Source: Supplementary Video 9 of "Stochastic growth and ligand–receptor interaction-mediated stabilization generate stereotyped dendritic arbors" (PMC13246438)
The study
The authors use mutants and live imaging to test how a receptor on the dendrite, DMA-1, and its extracellular ligands (such as SAX-7) shape the branched arbor of the sensory neuron PVD.

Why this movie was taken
It is one of a set of time-lapse movies comparing PVD dendrites in different genotypes at the L3 and L4 larval stages. This one shows a live L4 worm, immobilised with levamisole, of genotype dma-1(ΔLRR): the endogenous gene is edited to remove the extracellular leucine-rich-repeat (ligand-binding) domain, keeping the juxtamembrane, transmembrane and intracellular parts. Single greyscale panel: PVD is fluorescently labelled to show its shape; the exact marker is not stated for this movie. Frames are maximum projections of 12 planes (0.75 µm steps), one every 90 s; the printed clock (min:s) runs from 00:00 to 120:00. Scale bar 5 µm. By the paper's convention for PVD images, anterior is left and ventral is down.

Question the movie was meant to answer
How do the PVD dendrite branches behave over time at the L4 stage when DMA-1 lacks this domain?

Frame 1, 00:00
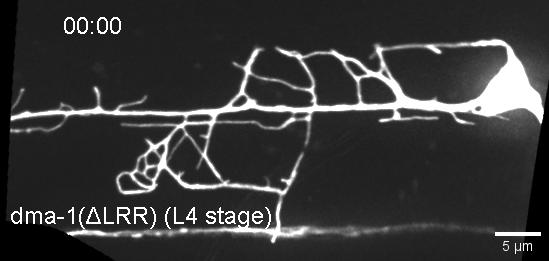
PVD is a mechanosensory and cold-sensing neuron whose dendrites lie between the epidermis and body-wall muscle. From the cell body at the posterior end here, the primary dendrite runs anteriorly. In wild-type L4 animals, secondary branches grow dorsally and ventrally from it, turn into tertiary branches along the muscle border, and send out quaternary branches, giving repeated "menorahs". DMA-1 normally guides this by binding epidermal SAX-7 and MNR-1 with muscle-derived LECT-2, then driving actin-based growth through partners such as HPO-30 and TIAM-1. Sister branches normally retract on contact, which keeps them apart.

This neuron's DMA-1 cannot read that ligand pattern but keeps its intracellular part, so the movie tests whether its branches can grow, turn and stabilise without ligand binding. The primary dendrite has formed, but no menorahs are recognisable. Branches instead cluster in one region, where they run obliquely, cross or join into closed loops, and make a tight mesh on the ventral side; other stretches carry only short stubs. Loss of dma-1 is known to remove most higher-order branches, so this tangle suggests the truncated receptor still promotes growth, but without spatial order. Some crossings may be overlaps in the projection. The beaded ventral process is probably an axon in the nerve cord, and one branch appears to reach it. A single frame cannot show which branches are stable.

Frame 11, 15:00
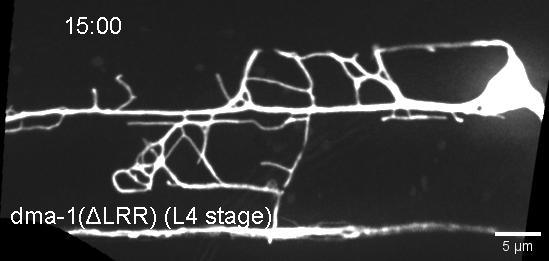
The neuron keeps a stable scaffold while its fine branches grow and withdraw within minutes. The primary dendrite and thick branches hold their layout. Inside the ventral triangle, a short stub lengthens by 03:00 and has largely withdrawn by 07:30. A twig on the anterior side of the mesh also extends, then shortens. Between 12:00 and 15:00, two branches of about 3 µm appear, one from the ventral secondary branch and one beside the dorsal loop, so growth can exceed 1 µm per minute. An anterior dorsal branch elongates and bends back on itself.

Such speeds fit actin-driven protrusion, so loss of the LRR domain has not stopped outgrowth. Whether the remaining receptor drives it through its intracellular part cannot be told here. Most loops persist despite contact, but the largest ventral one opens: the ventral secondary branch, joined until about 13:30 to the corner of the horizontal ventral branch, has let go by 15:00. That could be contact-triggered retraction or chance, and the loops that stay closed may be simple overlaps in depth. The small mesh openings narrow and reform, so that region is still being remodelled.

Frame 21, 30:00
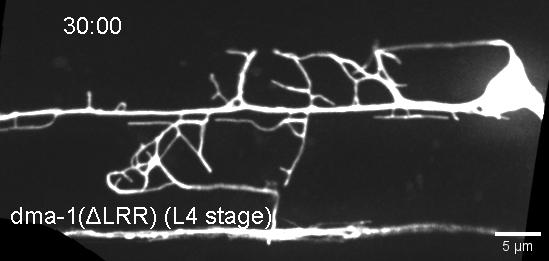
The arbor is turning over its contacts as well as its fine tips: several loops open while others form. In the dorsal loop, the cross branch has let go of the thick branch by 16:30 and stays a free tip. The oblique branch in the ventral triangle detaches from the horizontal ventral branch by 22:30 and backs off by about 1–2 µm. The ventral secondary branch regrows to the corner of the horizontal branch at 24:00, lets go again by 27:00 and ends about 1 µm away. Meanwhile a side twig at the horizontal branch's anterior bend grows into the mesh by 21:00 and closes a loop that lasts to 30:00. The thin branch beneath the primary dendrite separates by 27:00.

Touch followed within minutes by withdrawal fits self-avoidance, in which sister PVD dendrites retract after contact (PMC6605669), though chance retraction could look the same. The opened loops were probably touching or overlapping rather than fused.

Anteriorly, the bent dorsal branch shortens, arches back to the primary dendrite by 25:30, then shrinks to a tiny loop. New twigs sprout on the posterior dorsal branch by 30:00. Outgrowth clearly continues without the LRR domain, but many fine branches fail to stabilise, plausibly because ligand anchoring is missing.

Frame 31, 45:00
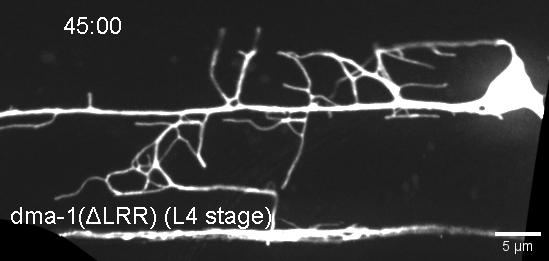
The neuron is in a growth phase: several tips extend for many micrometres in different directions while nearby twigs are withdrawn. The fastest burst is near the cell body, where a 1 µm stub at 30:00 becomes a posteriorly directed branch of about 6 µm by 31:30, some 3 µm per minute; it then stalls and shortens to about 5 µm by 45:00. At the anterior end of the mesh, a stub first seen at 42:00 becomes a wavy branch of about 6 µm by 45:00. A dorsal twig loses its side fork by 33:00, then climbs to roughly double its length, so outgrowth can persist for 15 minutes. Its thicker neighbour also extends dorsally, and two twigs lengthen beneath the dorsal process of the cell body after 40:30.

Meanwhile, two twigs inside the mesh loop retract, and the tiny anterior loop disappears. Another mesh twig curls into a ring by 40:30, then reopens by 45:00, showing again that apparent self-contact is not fusion. The ventral secondary branch touches the horizontal branch's corner at 40:30 and has parted again by 45:00.

Losing ligand binding therefore does not limit extension, probably because actin-driven protrusion continues. The varied headings and absence of menorah-like turns fit missing positional guidance, though the source of the growth drive remains unknown.

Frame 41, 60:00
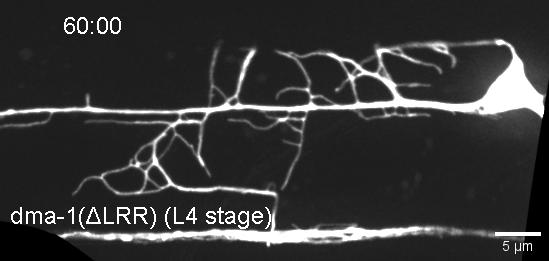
The neuron keeps exchanging branches, so growth in some places is offset by withdrawal in others. The fastest extension is a thin branch just ventral to the primary dendrite. It moves little until 52:30, advances anteriorly by nearly 4 µm in the next 90 s, about 2.5 µm per minute, then bends briefly and holds most of that gain at 60:00. Meanwhile, both tall dorsal branches, the wavy mesh branch and a posterior twig shorten by about 1–2 µm or more.

Contacts have mixed outcomes. The ventral secondary branch returns to the horizontal branch's corner by 52:30, separates by 57:00 and leaves a new side twig by 60:00. Among the ladder-like branches near the cell body, a thin oblique branch touches its anterior neighbour, lets go by 57:00 and backs off by over 1 µm. Both add support for contact-triggered retraction, which would mean self-avoidance does not require the LRR domain; chance touches remain possible. Yet the thin dorsal branch gains a spur that reaches the primary dendrite by 54:00 and stays, and a curled mesh twig straightens to bridge a small loop by 58:30.

Several tips curl without forming menorahs, consistent with protrusion lacking a ligand track to follow.

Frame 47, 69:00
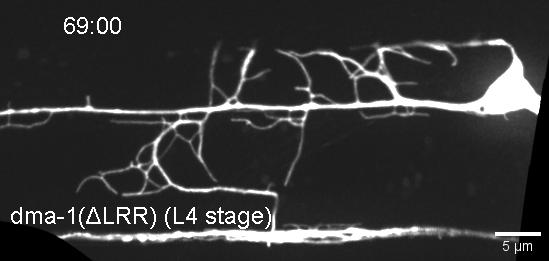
The neuron is now mostly withdrawing fine branches, while its thick scaffold stays put. The long thin branch just ventral to the primary dendrite loses about 3 µm from its anterior tip, so the growth there was not locked in. The side twig on the ventral secondary branch is gone by 66:00. A curled dorsal twig still measures nearly 4 µm at 66:00, then straightens and shortens by about 1 µm per frame to a stub of about 1.5 µm at 69:00. Some twigs nearer the cell body also shorten.

The mesh's anterior loop opens on its ventral side by 63:00, leaving two free ends. The oblique branch in the ventral triangle, which had backed off by 30:00, has grown a thin tip that reaches or nearly reaches the horizontal branch by 64:30, then ends just short of it, again compatible with contact-triggered retraction.

Protrusion has not stopped: the thick dorsal branch sprouts a side twig that shrinks to a stub by 66:00, is gone by 67:30 and regrows to about 3 µm by 69:00. A fine loop and short projections come and go on the cell body. Actin-driven sprouting probably continues, but new branches lack the ligand anchoring that would hold them.

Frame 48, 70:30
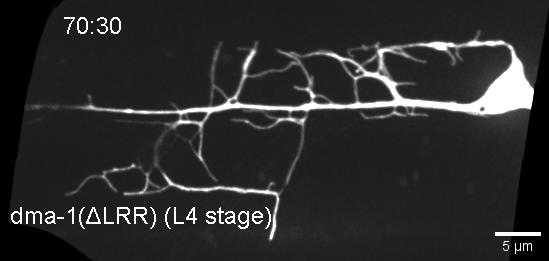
The neuron pushes out fine branches again, and two of them meet neighbours within 90 s. The side twig on the thick dorsal branch lengthens by roughly 3 µm and now reaches the next dorsal branch, closing an arc. If it all grew in this interval, that is about 2 µm per minute, fast but below the burst near the cell body at 30:00–31:30. The ventral secondary branch sends a thin tip across its small gap to the corner of the horizontal branch, its fourth return there. Its earlier stops were therefore not lasting avoidance, and whether this contact also ends in withdrawal is now testable. The wavy mesh branch also gains about 1 µm, and short projections sprout on the dorsal process near the cell body.

The ventral cord process has not degenerated: it vanishes entirely as the animal shifts, probably leaving the imaged depth. Dimming or loss of nearby mesh branches and the anterior dendrite's thin branch therefore cannot be read as retraction, and part of the twig's apparent gain could likewise come from refocusing.

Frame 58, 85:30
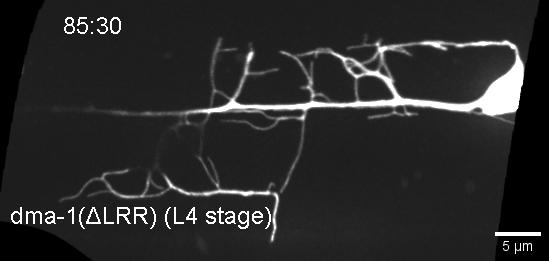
The neuron keeps testing contacts, with no single outcome. The arc formed by the thick dorsal branch's side twig survives until at least 78:00; its tip has let go by 81:00 and the twig is about half as long by 85:30. The ventral secondary branch loses its thin contact with the horizontal branch's corner by 72:00, touches again by 75:00, stays to 84:00 and is just parting at 85:30. Contact lasting several minutes before withdrawal fits weak or slow self-avoidance, but ordinary tip instability would look similar.

Ventrally, the oblique branch that had stopped short of the horizontal branch reaches it by 81:00 and stays. A fine twig then rises beside it, probably from the horizontal branch, and by 85:30 runs almost parallel, so closeness does not reliably repel sisters. The anterior mesh loop closes on its ventral side by 81:00. Its dorsal join fades and returns together with the mesh node beside it, so an opening there by 85:30 is probably loss of focus.

Near the cell body, two tips curl at 75:00 and soon retract, while twigs on the dorsal process also shorten. The fine process at the cell body's posterior-ventral side by 81:00 is probably not wholly new, because a similar one showed there repeatedly before 60:00. The anterior primary dendrite fades, probably through focus rather than loss.

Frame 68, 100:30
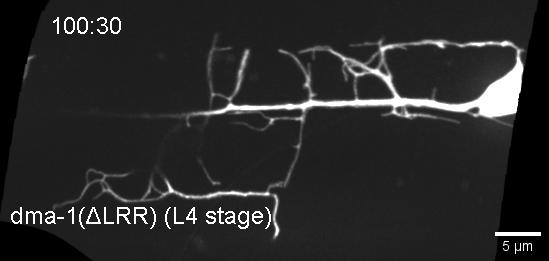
The neuron puts its strongest growth into the bare stretch near the cell body, but cannot keep all of it. Beneath the primary dendrite, a branch extends posteriorly after 91:30 to over 6 µm by 94:30, about 2 µm per minute, passes 7 µm by 97:30, then shortens slightly. Dorsally, one site fires twice: a branch of nearly 3 µm at 94:30 is a stub at 96:00, then a bent branch of about 6 µm by 97:30. At about 3 µm per minute this equals the fastest burst so far, but only a stub remains by 100:30, with no sister contact visible. Such collapse suggests failed stabilisation, probably for lack of ligand anchoring, rather than self-avoidance.

Elsewhere, the thick dorsal branch's side twig is gone by 94:30, and a twig of about 2 µm hangs from the ladder-like branches from 91:30. The oblique branch has let go of the horizontal branch by 93:00, and its parallel twig is gone; that contact was only temporary. Meanwhile, the ventral secondary branch has left the corner, but a short twig on the horizontal branch elongates after 87:00, meets it by about 91:30 and crosses it by 93:00. By 99:00 this short link joins or overlaps the two. An anterior mesh tip also curls into a new loop.

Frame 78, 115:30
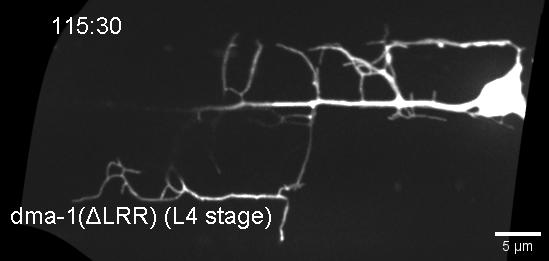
The neuron is making mostly short probing branches, and none becomes a lasting, ordered addition to the arbor. Near the cell body, the dorsal stub left by the earlier collapse regrows to nearly 3 µm with a bent tip by 103:30, shortens within 90 s, and is a stub again at 115:30. Repeated sprouting from one site suggests that local actin drive persists there while the new tip fails to stabilise. Smaller stubs come and go beside it. The posterior-running branch beneath loses about 1.5 µm, and a curved side twig of nearly 3 µm lies beside it at 109:30–111:00 before withdrawing.

A dorsal twig rises about 2 µm from the dorsal process by 111:00 and remains. The short link between the ventral secondary and horizontal branches nearly parts at 103:30, then closes; a twig there extends past the secondary branch at 106:30 and later shortens. Close contact again fails to force prompt withdrawal. The anterior mesh loop also persists.

Fading along the anterior dendrite and its ventral branches probably reflects focus, so loss there is uncertain.

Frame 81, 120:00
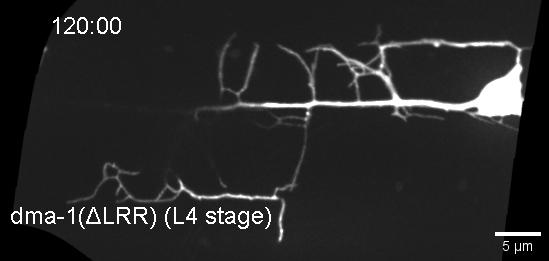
The neuron ends the two hours still swapping short branches, and it has built no menorah. Near the cell body, both dorsal stubs, each about 1 µm, withdraw one after the other and are gone by 118:30, including the one at the site of repeated sprouting. A ventral stub appears as the second disappears, but is only a nub 90 s later, so actin-driven initiation probably continues while consolidation fails.

Other tips do extend. A spur at the posterior corner of the dorsal process grows by over 1 µm to the edge of view by 118:30. The fine process beneath the cell body gains at most about half a micrometre before the shifting edge of view cuts it off, so its growth is uncertain. In the mesh, a faint branch descends about 1 µm by 118:30 and ends in a bent tip just short of the horizontal branch, although focus may exaggerate this gain. Turning before contact could be avoidance or undirected wandering.

The thick scaffold and the ventral secondary branch's link persist. Overall, losing the LRR domain leaves outgrowth and retraction active, but growth unordered, consistent with missing ligand guidance and anchoring.

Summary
PVD normally builds menorahs as DMA-1 reads epidermal and muscle-derived ligands and couples them to actin-driven growth. This neuron's DMA-1 lacks the ligand-binding LRR domain. Over two hours, it keeps its primary dendrite and thick branches while fine branches turn over within minutes. Bursts reach about 3 µm/min as early as 30:00–31:30, near the cell body, and again at 96:00–97:30. Growth dominates by 45:00, including a wavy mesh branch of about 6 µm, and withdrawal dominates by 69:00. After 91:30 a branch beneath the primary dendrite extends to about 7 µm, while a dorsal branch of about 6 µm at 97:30 is a stub again by 100:30. Contacts are made and broken repeatedly: the ventral secondary branch lets go of the horizontal branch's corner by 15:00, returns at 24:00, 40:30, 52:30, 70:30 and 75:00, and withdraws each time, before a short twig links the two from 99:00. No menorah forms. Probably actin-driven protrusion persists, but without ligands to steer and anchor it. Anterior fading after 70:30 is probably loss of focus, not retraction.

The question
At L4, branches without the LRR domain are highly dynamic: they grow, curl, withdraw and resprout, but do not organise into menorahs. Comparing 00:00, 45:00 and 69:00 shows the stable scaffold and changing fine branches; 96:00–100:30 shows rapid growth followed by collapse; 120:00 confirms that no ordered arbor has formed. The movie clearly answers how this neuron's branches behave, but only partly what the domain does. It shows that outgrowth does not require ligand binding through the LRRs. Beside it, the paper's dma-1(null) L4 neuron has few branches and a simpler arbor, and its sax-7(null) L4 neuron makes disordered, changing ones, so this neuron is more branched than the null; these are single animals. In other work, DMA-1 point mutants that cannot bind ligand also make disordered branches, through HPO-30 and TIAM-1, with more tip growth and retraction than wild type (PMC12680191). This movie alone cannot show that the truncated receptor drives growth, or that contact causes retraction. The animal is immobilised and loses focus.

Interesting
First, the dorsal process from the cell body meets a posterior dorsal branch, and this large loop stays closed from 00:00 to 120:00 while smaller loops open. It could be self-fusion, adhesion or overlap; persistence is certain, fusion is not. The dma-1(null) L4 neuron has a similar dorsal branch that runs posteriorly past its cell body without joining it, so here too the branch may only cross the cell body in projection. Electron microscopy, or cutting one side and checking for continuity, would test this.

Second, the stub dorsal to the primary dendrite near the cell body sprouts repeatedly (93:00–117:00) from one unmoving base, suggesting a local actin-initiation site. Imaging F-actin, HPO-30 and TIAM-1 there, and repeating the movie in hpo-30 or tiam-1 mutants, would test it.

Third, the ventral secondary branch's five returns to one spot, with contacts lasting from one frame to about 9 minutes, look like repeated touch and withdrawal. PVD self-avoidance uses UNC-6 with UNC-40 and UNC-5 (PMC6605669), which need not involve the LRRs. Whether touch triggers the withdrawal is uncertain; repeating the movie in unc-6 or unc-5 mutants, with faster imaging, would tell.

